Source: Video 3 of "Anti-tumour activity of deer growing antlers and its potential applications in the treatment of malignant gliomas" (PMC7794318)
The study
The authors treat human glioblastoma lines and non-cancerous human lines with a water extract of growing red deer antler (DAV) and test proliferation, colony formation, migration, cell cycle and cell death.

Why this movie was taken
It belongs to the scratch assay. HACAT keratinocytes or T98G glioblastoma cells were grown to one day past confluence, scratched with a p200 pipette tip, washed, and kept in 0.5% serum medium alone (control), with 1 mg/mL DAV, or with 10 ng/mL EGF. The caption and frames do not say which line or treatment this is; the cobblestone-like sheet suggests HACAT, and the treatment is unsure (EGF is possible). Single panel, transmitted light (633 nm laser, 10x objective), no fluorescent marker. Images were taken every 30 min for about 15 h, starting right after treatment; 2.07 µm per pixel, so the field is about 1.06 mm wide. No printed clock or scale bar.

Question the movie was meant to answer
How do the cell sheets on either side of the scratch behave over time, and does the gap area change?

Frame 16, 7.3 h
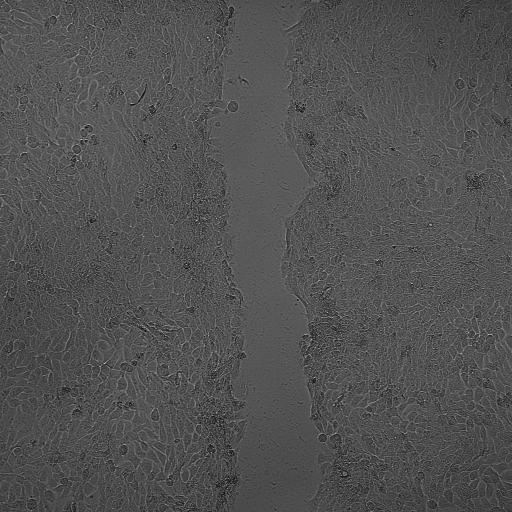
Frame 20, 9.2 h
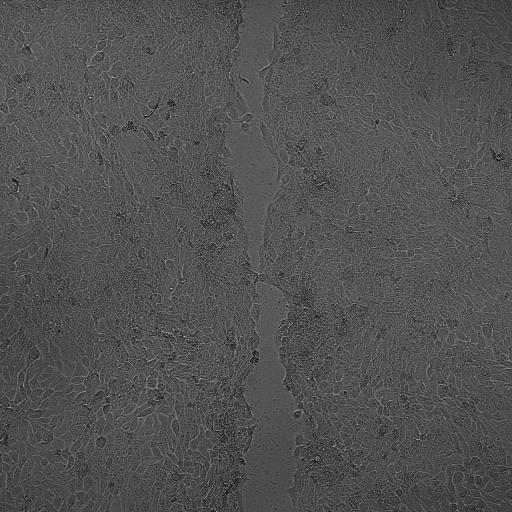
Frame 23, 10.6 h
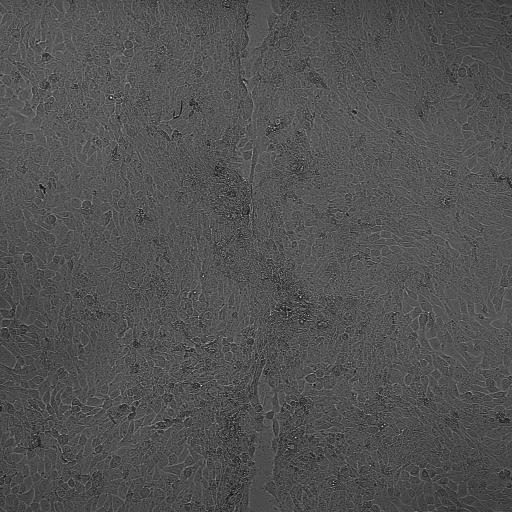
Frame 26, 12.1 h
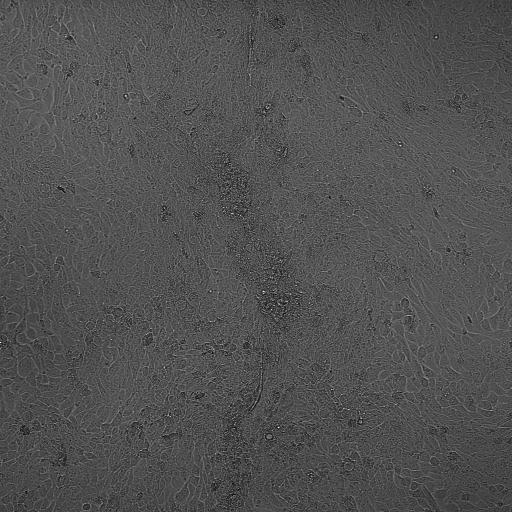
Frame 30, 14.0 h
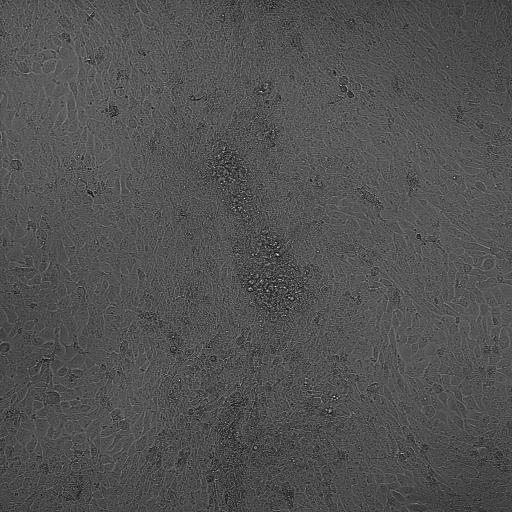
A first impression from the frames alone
The heaped seam patches are seeded before contact, one in each sheet, and are later joined into an oblique chain. Frames: a dark granular zone builds within tens of µm of the slower margin from about 5.8-6.8 h, well before first contact at 9.2 h. The dense clump at the faster sheet's lower notch is present from about 3-4 h. After closure the two become the ends of one oblique chain and fill with distinct refractile rounded bodies between about 11 and 14.5 h. This revises my earlier emphasis on collision: patch position appears set by where each margin lagged while its interior kept arriving, and collision only amplifies it. Inference: a free edge that fails to advance acts as a sink for flow, so local cell density, and perhaps later multilayering or extrusion, is fixed hours before the sheets meet. Established work links crowding in epithelia to live-cell extrusion, but dying cells, piled scratch debris or tall columnar cells could look the same here.

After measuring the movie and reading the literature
Seam cell heaps begin before wound edges meet
In one movie of a skin-cell sheet closing a scratch, both heaps of grainy tissue on the seam traced back to faint grainy spots present before the edges met, but most thickening came after contact, other equally grainy spots made no heap, and lagging edge did not mark the places.

A scratched HACAT sheet treated with antler extract (video legends) closes at about 9-10 h and keeps an oblique chain of coarse, refractile heaps on its seam. The first reader proposed that each heap was seeded in one sheet before contact, because the margin there lagged and became a sink.

What could not be tested comes first. There are no nuclear, height or death markers, so whether the grains are crowded, layered, extruding or dying cells is unknown, and nothing was perturbed, so cause is inference.

The seeding claim holds in a narrow form. Both lobes of the chain, 2 of 2, trace to a granular spot present before contact: the upper to the left sheet about 60 um behind its margin, the lower mainly to the right sheet's notch. But of twelve spots at f18 only two end mainly in the chain, and of five within 105 um of the gap only two. Equally granular spots further down do not. The lower lobe is also mixed, a tenth to a third from the left sheet.

The seeds are faint, about 1 SD above other tissue at f18 against about 4 at f32. Slightly over half the compaction follows contact, and over all tissue later compaction tracks final granularity better than earlier compaction (0.73 against 0.57). Flecks in the notch from the first frames mean debris may contribute.

The proposed cause is not supported. In this movie slow margin advance has the wrong sign, and lying behind neighbouring edge predicts nothing; across three HACAT movies it reaches p below 0.05 in 1 of 12 tests, the EGF left margin. Compaction of near-margin tissue before contact does better, in 5 of 6 margins, though the flow and granularity come from the same images, the smallest possible p is about 0.02, and the flow underestimates convergence by about 30%.

In the untreated control a heap with bright round bodies appears behind a notch while the gap is open, so neither contact nor extract is needed for a heap. EGF cells show a similar zone. Both are by eye; neither was tracked to a final seam heap. The T98G movies do not close as sheets.

In the passages and figure I looked at, the source plots gap area and rate only. Uneven density and crowding in spreading epithelia are known, and density before contact affects colliding sheets. What is left is a modest new case from one tracked movie.

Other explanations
1. Mainly post-contact convergence, with pre-contact spots incidental: about 0.2. For: steepest granularity rise and about 55% of log-compaction after f20; 3 of 5 near-margin spots make no chain. Against: both lobes had spots beforehand; control heap with an open gap.
2. Lagging margin as passive sink (the reader's cause): about 0.07. For: left sheet is slower (8.9 against 16.0 um/h), EGF left margin p 0.02. Against: main and control tests null or reversed.
3. Scratch debris, folded margin or dying cells: about 0.1 as main cause; a contribution to the notch seed is plausible. For: flecks in the notch from f1-2. Against: left seed starts as ordinary tissue (z 0.04 at f1), grains multiply late. Late death is untested.
4. Focus, illumination or extract toxicity: about 0.03. Background granularity falls from 0.173 (f16) to 0.156 (f32) while the lobes rise; look-alike heaps in control and EGF.

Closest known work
Nearest opened: PMC11378474 (passages), a review/theory paper. Same: packing density and compressive stress accumulate unevenly in spreading epithelia, with flow collisions adding stress, leading to jamming or live-cell extrusion. Differs: no scratch seam and no tracing of heaps to spots before contact in the passages read. 
PMC9276766 (opened, passages): colliding monolayers; density differences existing before contact set boundary motion. Differs: no seam heaps in the passages read. 
Not opened, abstracts only: PMC5990758 (density and velocity waves), PMC4337653 and PMC12571905 (crowding-driven extrusion), PMC4388528 (convergence and extrusion at palate seam). 
Left as new: only the link, in one HACAT movie, between seam heaps and tracked spots in each sheet before contact.

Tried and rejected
First block-matching run returned nothing, probably a timeout; replaced by FFT matching. Saturated granularity map replaced by a smoothed one. Lagging edge and slow advance as predictors: not supported. Whole-frame registration as drift measure: rejected. Control gap-width column read 0 px at f21 although enlarged frames show the gap open, so not used; the control box-maximum also jumps between places and is not a tracked patch. EGF hotspot fates not usable: the top-of-frame candidate leaves the field and no spot reaches the 0.27 cutoff; control lines of that output were cut off.

